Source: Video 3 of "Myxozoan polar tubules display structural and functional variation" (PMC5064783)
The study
The authors compare how polar capsules work in myxospores of three Myxobolus species, which are parasitic cnidarians of fish. Each capsule holds a coiled, inverted tubule that is ejected on firing. Capsules are dye-labelled, triggered chemically and filmed.

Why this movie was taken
It shows M. klamathellus myxospores, isolated from cysts in a blue chub, dried and rehydrated. Toluidine blue labels the anionic poly-γ-glutamate content of the capsules; 0.1 M NaOH induces discharge. Single-panel colour light microscopy. The red circle marks the capsule about to discharge; per the caption, an added arrowhead marks a tubule. The colour camera averaged 12 frames per second, but this clip's timing is not stated and many frames are repeats. The caption gives the scale bar as 5 µm; this is uncertain, as the field looks wide for a close-up.

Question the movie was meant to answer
When a capsule is triggered, how do its tubule and the spore behave, and does either interact with its surroundings?

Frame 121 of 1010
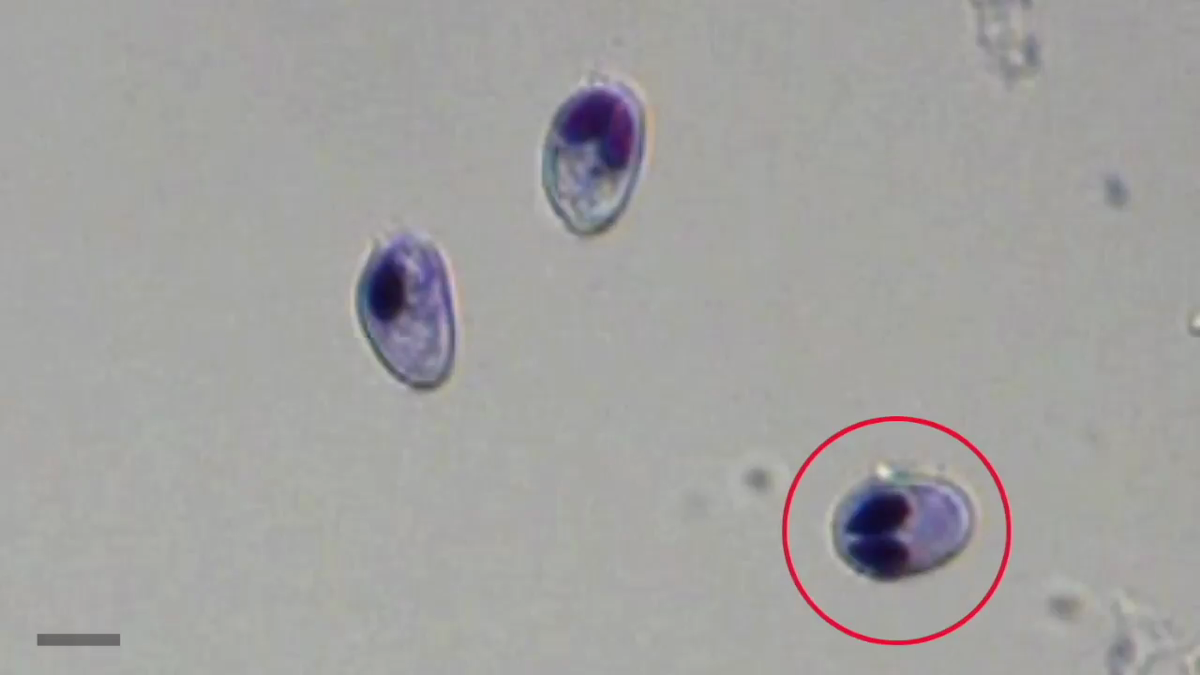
These are three myxospores, the resistant stage of *Myxobolus klamathellus* released from its fish host. Each is a hard, two-valved shell enclosing two polar capsules at its front end and, behind them, the infective sporoplasm. A polar capsule is a cnidarian stinging organelle (nematocyst) adapted to parasitism, with an inverted tubule coiled inside its wall. In related nematocysts, poly-γ-glutamate and its counter-ions build up osmotic pressure, and when the apical plug opens the tubule turns inside out as it shoots forward. In myxospores this is thought to anchor the spore to the gut lining of an annelid worm that swallows it. Here NaOH replaces the natural trigger, so the test shows what the discharge machinery can do without a host, and whether the tubule moves the spore or catches on anything.

The circled spore is still loaded: both capsules stain densely with toluidine blue, so they retain their polyanion, and they converge on the front pole with the paler sporoplasm behind. The uppermost spore also keeps two stained capsules, overlapping because it lies tilted. The third shows only one; its partner has probably already discharged and lost its contents, though it could be hidden or unstained. No extruded tubule is visible yet.

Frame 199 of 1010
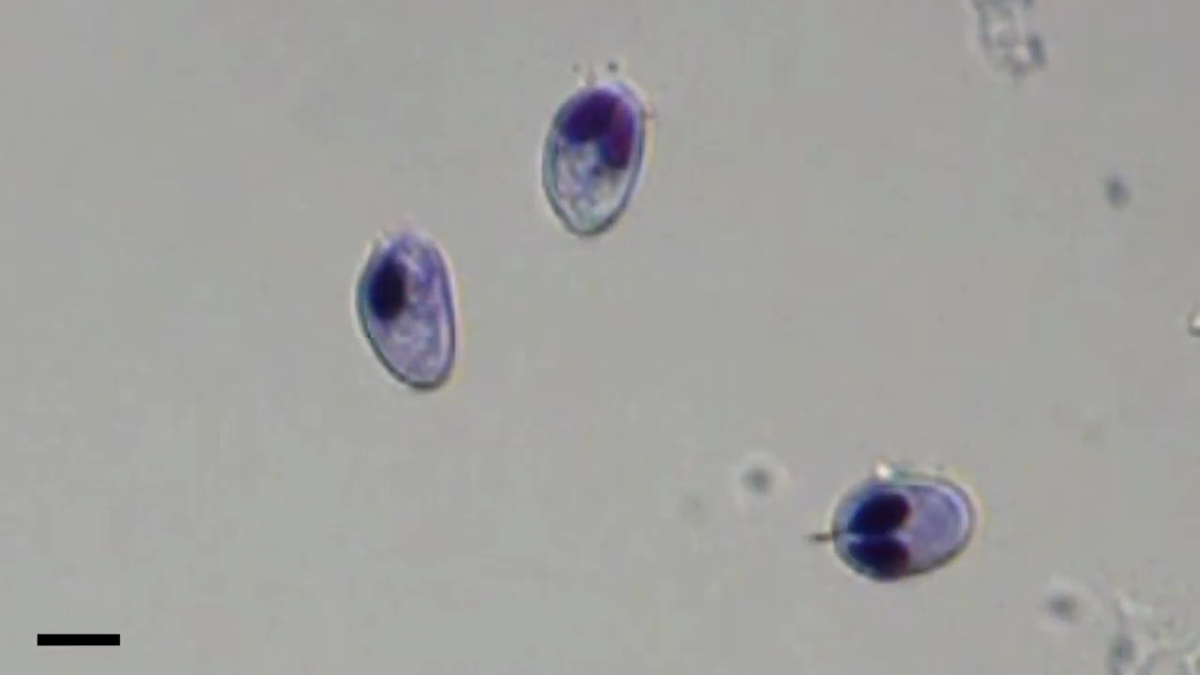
The circled spore has started to fire. It stayed unchanged through most of this interval, and then a short, dark, straight tubule, roughly a sixth of the spore's length, emerged from the front pole where the two capsules converge. The trigger has therefore probably opened one capsule's apical plug, letting internal pressure evert the tubule base first, so that new length is added at the advancing tip.

The tubule leaves so near the midline that I can't tell which capsule it comes from. Both still stain densely and keep about their original size, so little polyanion has been lost, as expected if most of the tubule is still coiled inside. The tubule's dark look suggests it carries dye-binding material, although a fine filament can also look dark through refraction.

The shell has not recoiled, and the tubule touches nothing so far. The other two spores keep their stained capsules, so discharge is not synchronised between spores sharing this preparation.

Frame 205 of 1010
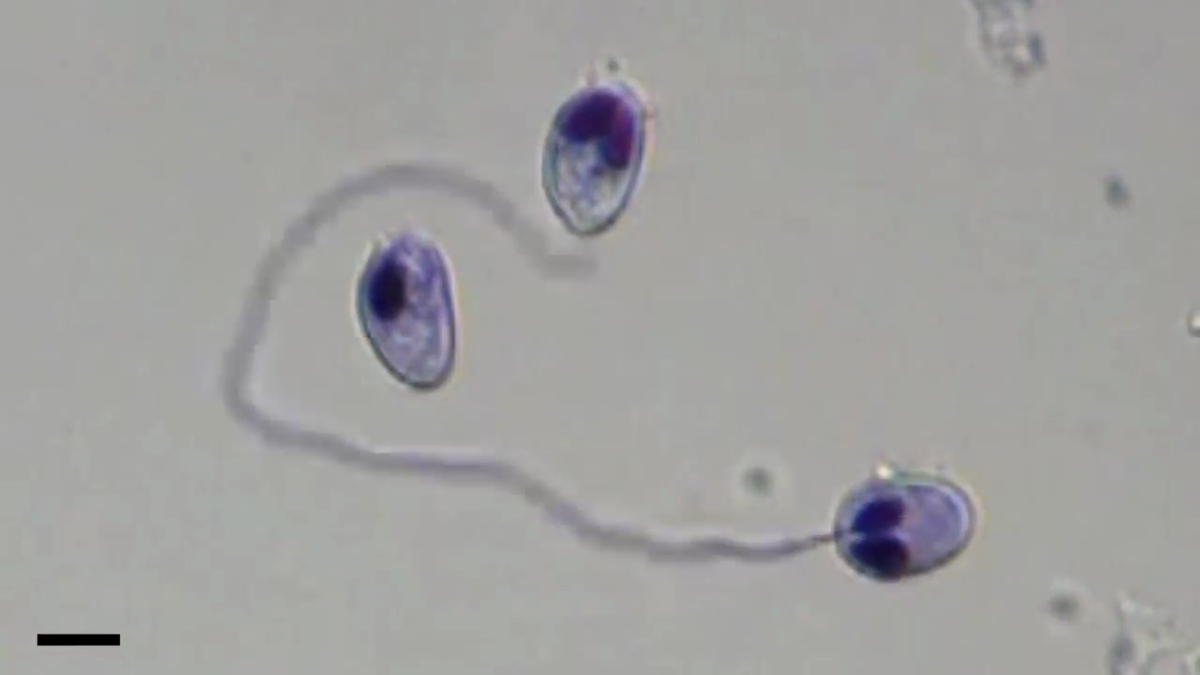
The capsule has driven out its tubule almost explosively: the short stub became a filament about eight spore lengths long between two successive distinct images. Because the clip repeats frames, I can't give a true speed or tell whether the stub really paused. Such an abrupt extension fits stored osmotic pressure, and probably elastic recoil of the capsule wall, rather than slow growth, though the advancing tip itself was not caught.

The capsule on the side facing the other spores is the one that fired: its dense area shrinks by about a third and the stain it holds falls by roughly half, while its partner is unchanged. The loss fits the coiled tubule and part of the polyanion leaving together as the wall shrinks; the rest remains inside. The gentle waves along the tubule may be left over from its coiling.

The tubule loops around one neighbour and ends near the rear of the other, but most of it is out of focus and probably at another depth, so this is not evidence of contact. Neither neighbour shifts, and the firing spore shows no obvious recoil: discharge has deployed the tubule without moving the spore.

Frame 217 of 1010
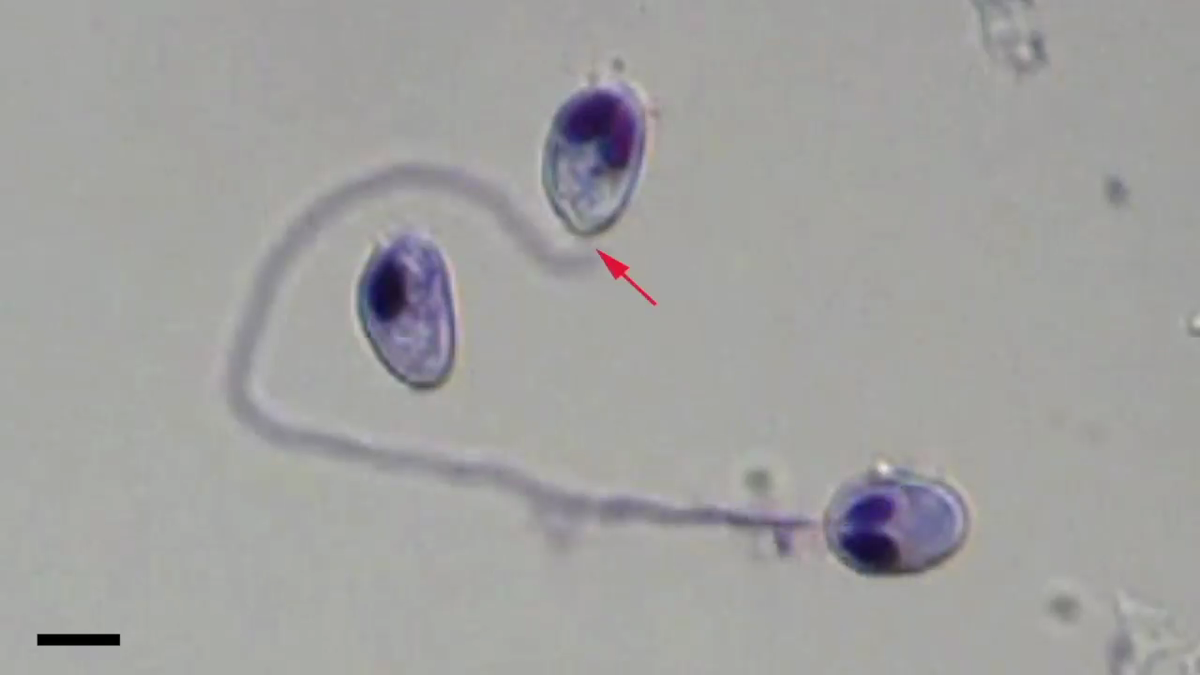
The extended tubule has probably begun to shorten, pulling its spore along. In one abrupt step, the wavy stretch nearest the spore became much straighter while the spore shifted forward by about 5% of its length. A merely relaxing tubule would push the spore away as it straightened, so contraction fits better, perhaps from elastic recoil of a wall stretched during eversion. A change in tilt or fluid flow is also possible. Eversion left the spore in place; it is the shortening that moves it, toward its tubule.

The far loop and tip stayed in place, so drag or adhesion may be holding them. The arrow marks the tip beside the uppermost spore, but that spore has barely stirred, so attachment to it remains unproven.

The fired capsule has shrunk again, to about half its original dense area, and holds only about 30% of its original stain, while its partner is nearly unchanged. Smudges now lie along the tubule's former path. They could be capsule contents left behind where the tubule leaked, or motion remnants, and the pale gap at its base need not mean detachment.

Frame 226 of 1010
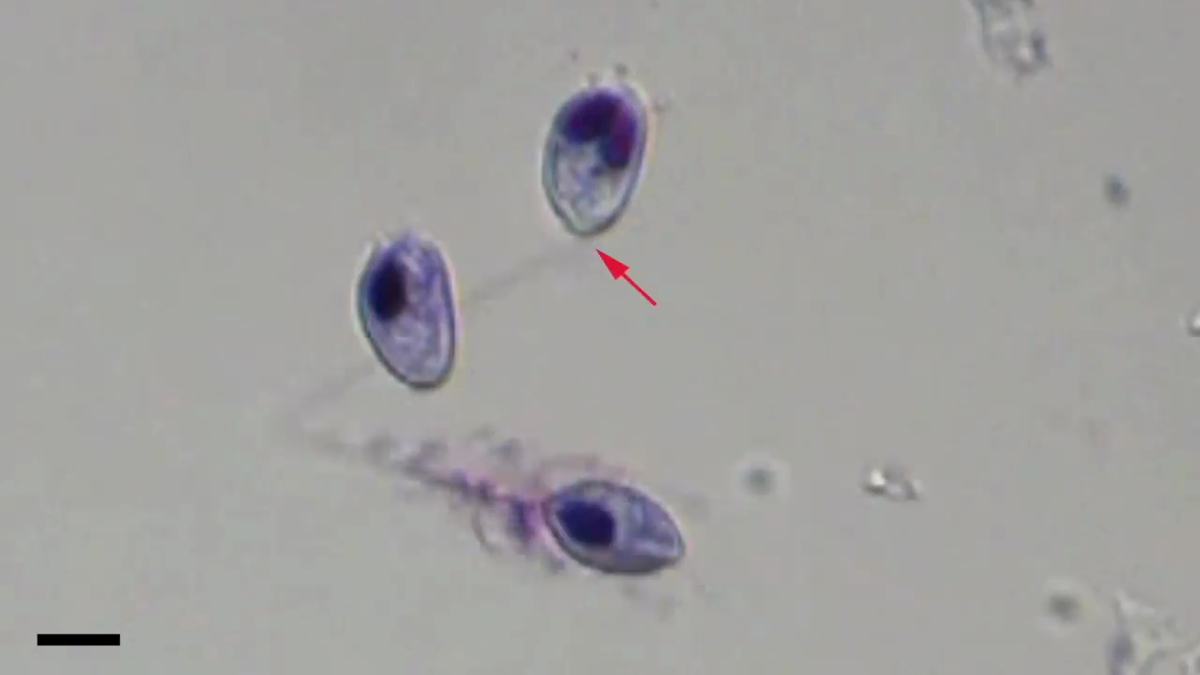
The tubule is contracting and hauling its spore along. The spore has advanced about two spore lengths in two abrupt steps while the visible tubule shortened to little more than half. Free particles and both neighbours stayed essentially put, which rules out bulk flow. The tubule's loop has collapsed into two straight stretches that cross the near neighbour without shifting it, probably at another depth. Its tip still ends at the uppermost spore's rear, so it is probably stuck there or to the glass beneath. Elastic recoil of the stretched wall remains my best guess for the force.

The fired capsule, already much reduced, turned pale during the first step as metachromatically stained material appeared at the front pole and along the nearby tubule, probably escaped polyanion, perhaps with crumpled tubule wall. A smudge on the tubule's former path persists through that step, so it is probably real shed material. The spore then rolled toward edge view, so seeing only one dense capsule doesn't mean the second fired.

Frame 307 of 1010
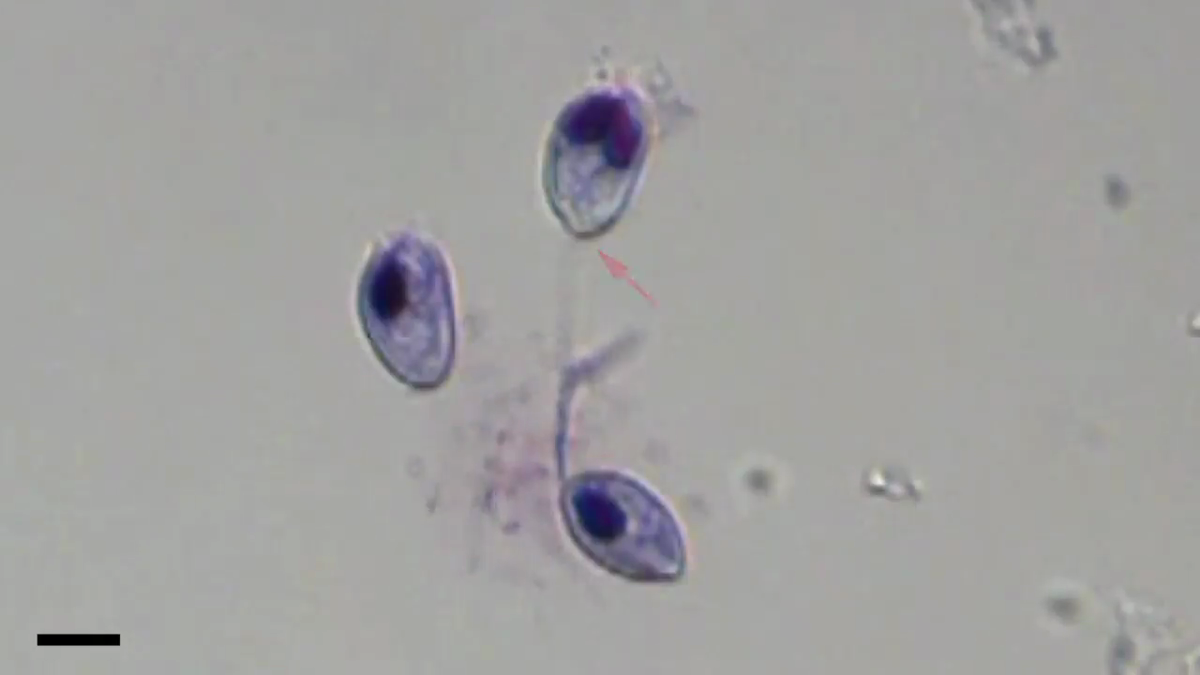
The tubule has pulled in its slack, then stopped contracting. In one abrupt step it swept clear of the near neighbour without shifting it, confirming that it had crossed at another depth. It now takes a direct path, about 1.6 spore lengths long and less than half its earlier route, to the uppermost spore's rear. The fired spore pivots slightly as its front pole turns toward the tubule, then stays put.

The far end has held throughout, so it is probably stuck. The uppermost spore now turns slightly, by nearly 2°, its front pole swinging while its rear, where the tubule ends, hardly shifts; the near neighbour shows almost no such turn. It levels off soon after the slack is in. This hints that the tubule pulls on that spore, but it was already turning slowly before discharge, so the glass could still be the anchor.

A thicker side arm leaves the tubule midway, probably a folded, collapsed loop. Beyond it the tubule becomes thinner and paler, from emptying, tension or defocus.

The shed material stays behind, breaks into specks and fades, which favours escaped capsule contents diluting in the medium and weakens my crumpled-wall idea. The second capsule remains densely stained and presumably loaded, so a spore's two capsules need not fire together.

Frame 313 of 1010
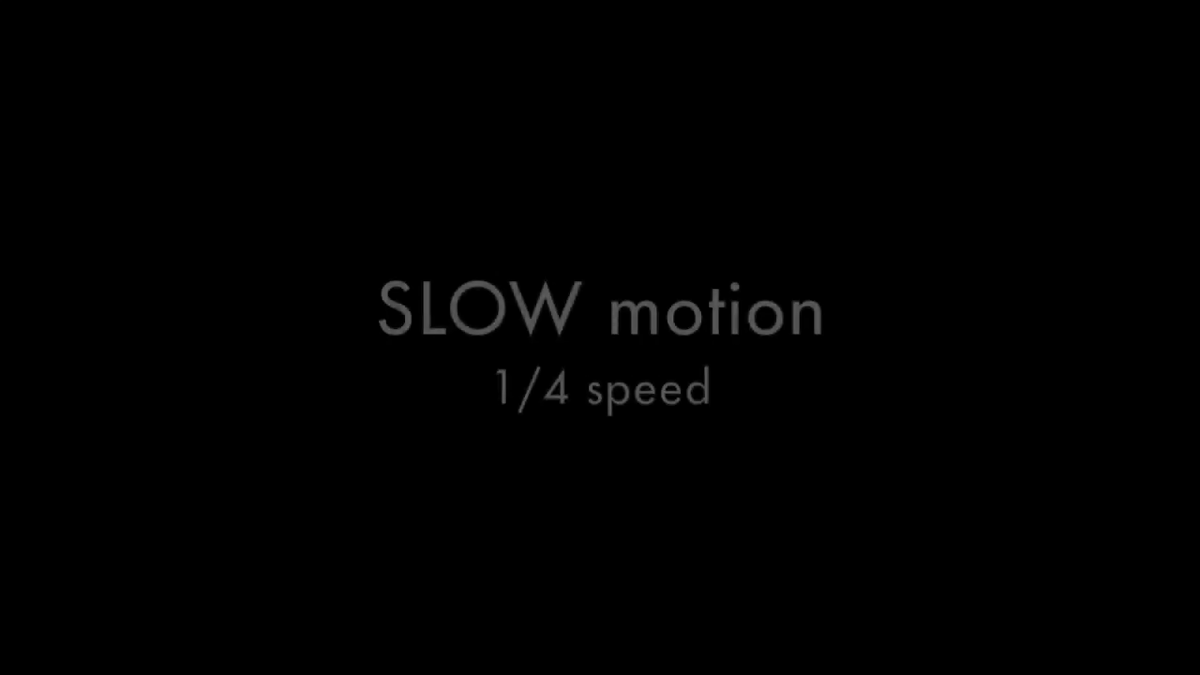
The spores did not visibly change before the recording was interrupted by a title announcing slow motion at quarter speed. In the last image, the fired spore is still held at the near end of its shortened tubule, the side arm persists, and the unfired capsule remains densely stained. The contracted state therefore seems stable, at least over this short stretch, with no sign of the tubule lengthening again or letting go. The uppermost spore has stopped its slight turn and is not being dragged, so whether the tubule is anchored to it or to the glass remains open.

What follows is probably a replay of the same discharge, so reloaded capsules and an undeployed tubule would not mean recovery or a second firing: an everted tubule is not known to re-coil into its capsule. If it is the same recording, slowing it can clarify the order of eversion, shortening and loss of capsule contents, but cannot reveal steps that fell between camera exposures.

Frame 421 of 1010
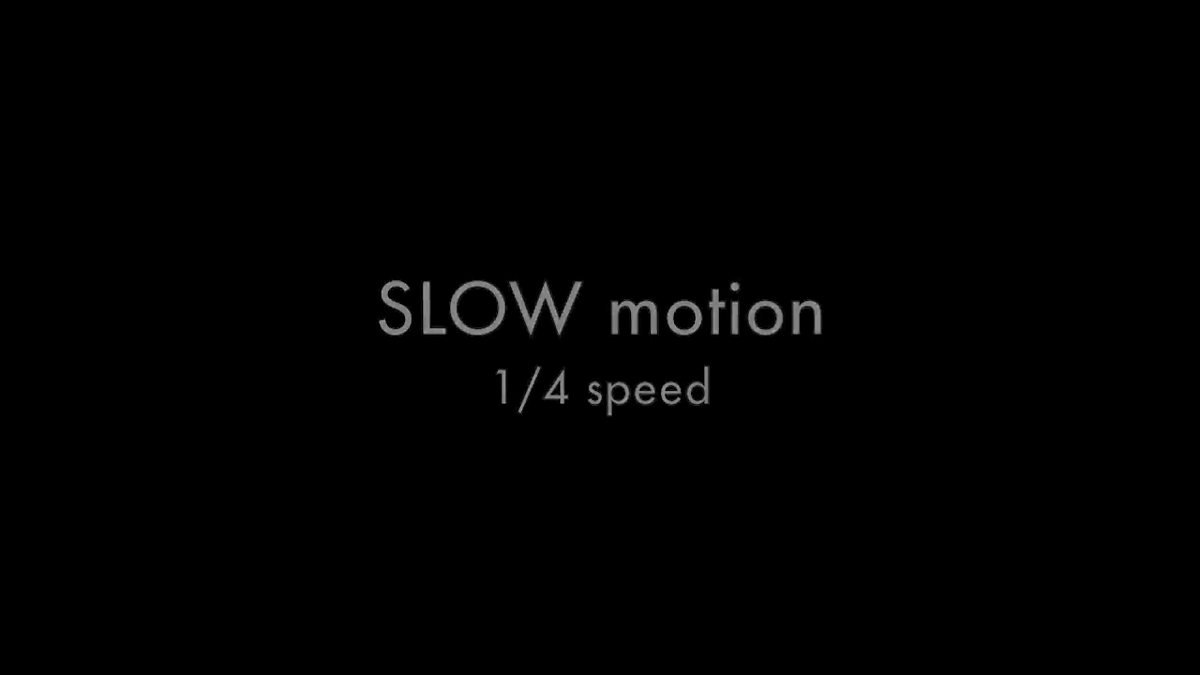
No spore is in view during this interval, only the slow-motion title, so it adds no evidence about the tubule, the capsules or the anchor. The title's duration is editing time, not time the spores spent in NaOH, so it can't be used to judge how long the contracted state lasts.

The questions for the slowed sequence stand. One is how much of the fired capsule's stain leaves at each stage; so far it lost about half as the tubule everted, more when shortening began, and paled further as the spore was first hauled forward. That would suggest that part of the content travels out with the tubule and the rest follows, though the order rests on very few distinct images. The other is whether the far tip is fixed to the uppermost spore or to the glass, which a movement of that spore in step with the tubule would help settle.

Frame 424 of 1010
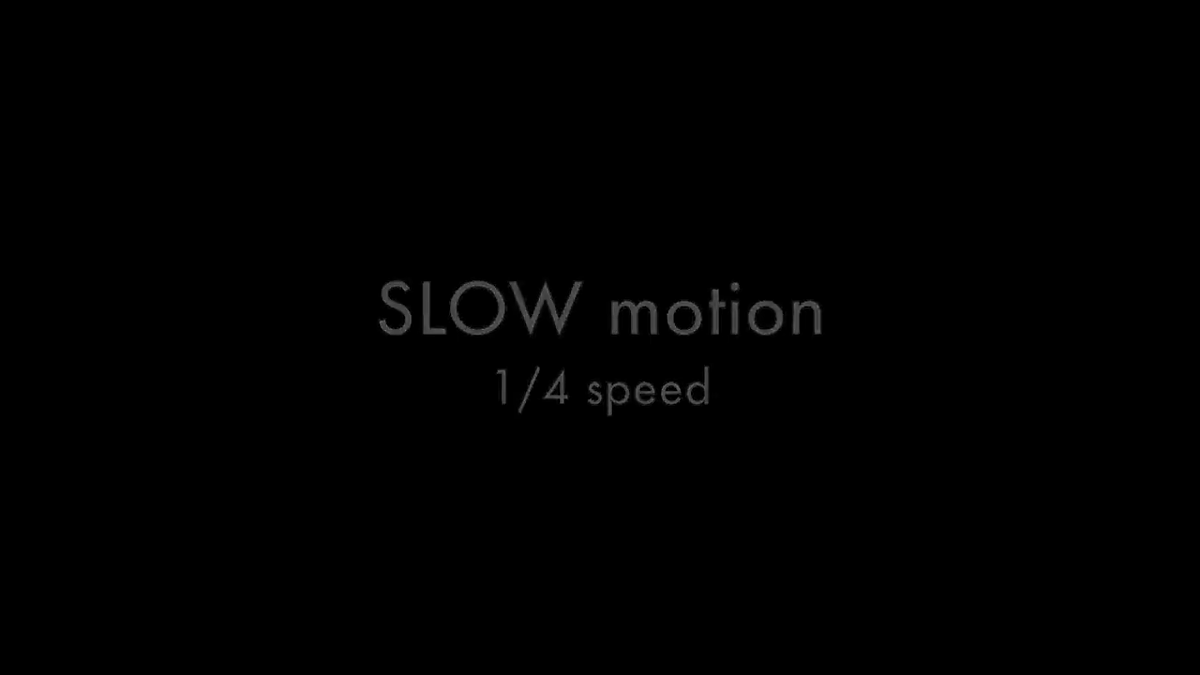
The spores are still out of view while the slow-motion title fades, so this interval says nothing new about the tubule, the capsules or the anchor, and the account of a tubule that everts, shortens and pulls its spore along stands unchanged. The fade is an editing transition and does not reflect any change in the preparation.

When the spores return, the state of the circled spore will show where the sequence restarts: two densely stained capsules and no tubule would mean a replay from before discharge, whereas one pale capsule and a shortened tubule would mean the recording has simply continued.

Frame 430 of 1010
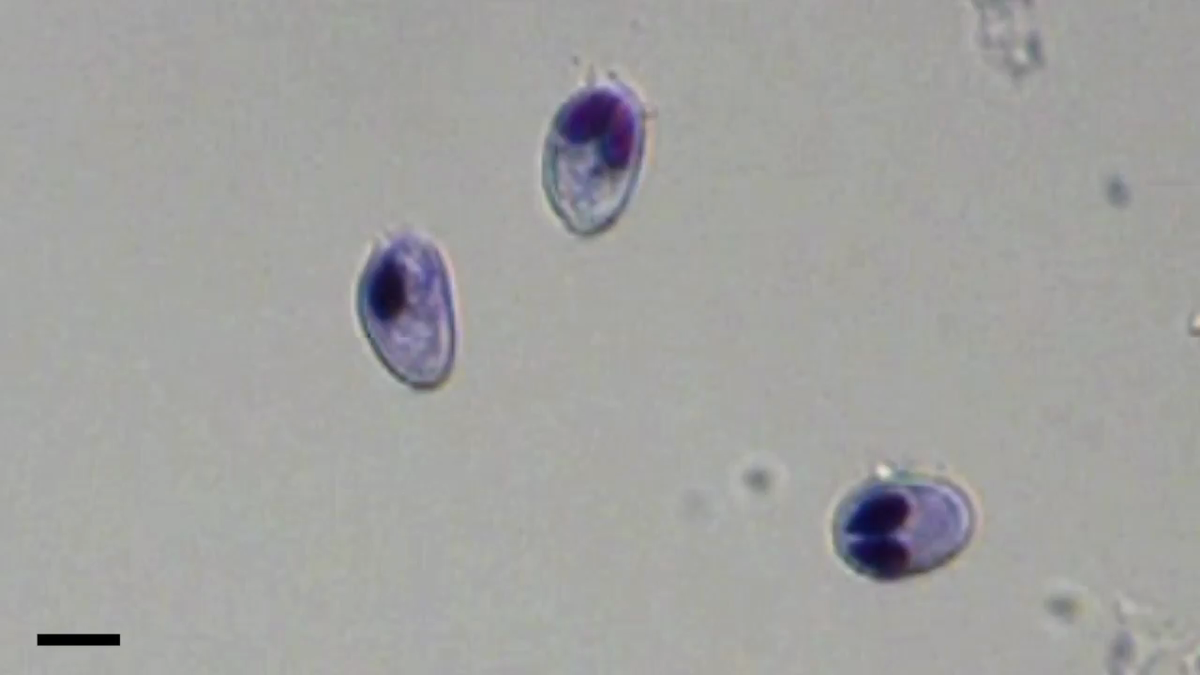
The sequence has restarted before discharge: the spore that later fires again holds two densely stained capsules of similar size, with no tubule at its front pole. This is a replay rather than reloading, since all three spores are back in their starting arrangement. Its capsules still retain their polyanion, and presumably both inverted tubules, behind closed apical plugs.

This resting state is a useful baseline. No stained material or filament is visible in the space between the spores or at the uppermost spore's rear, where the tubule tip will later hold. That supports the view that the material seen later along the tubule came from the fired capsule, and wasn't debris already lying there. The near neighbour already has only one dense capsule, with a paler area where its partner would sit, so its missing stain is not a consequence of this discharge; whether it fired earlier remains uncertain, as no tubule is visible beside it.

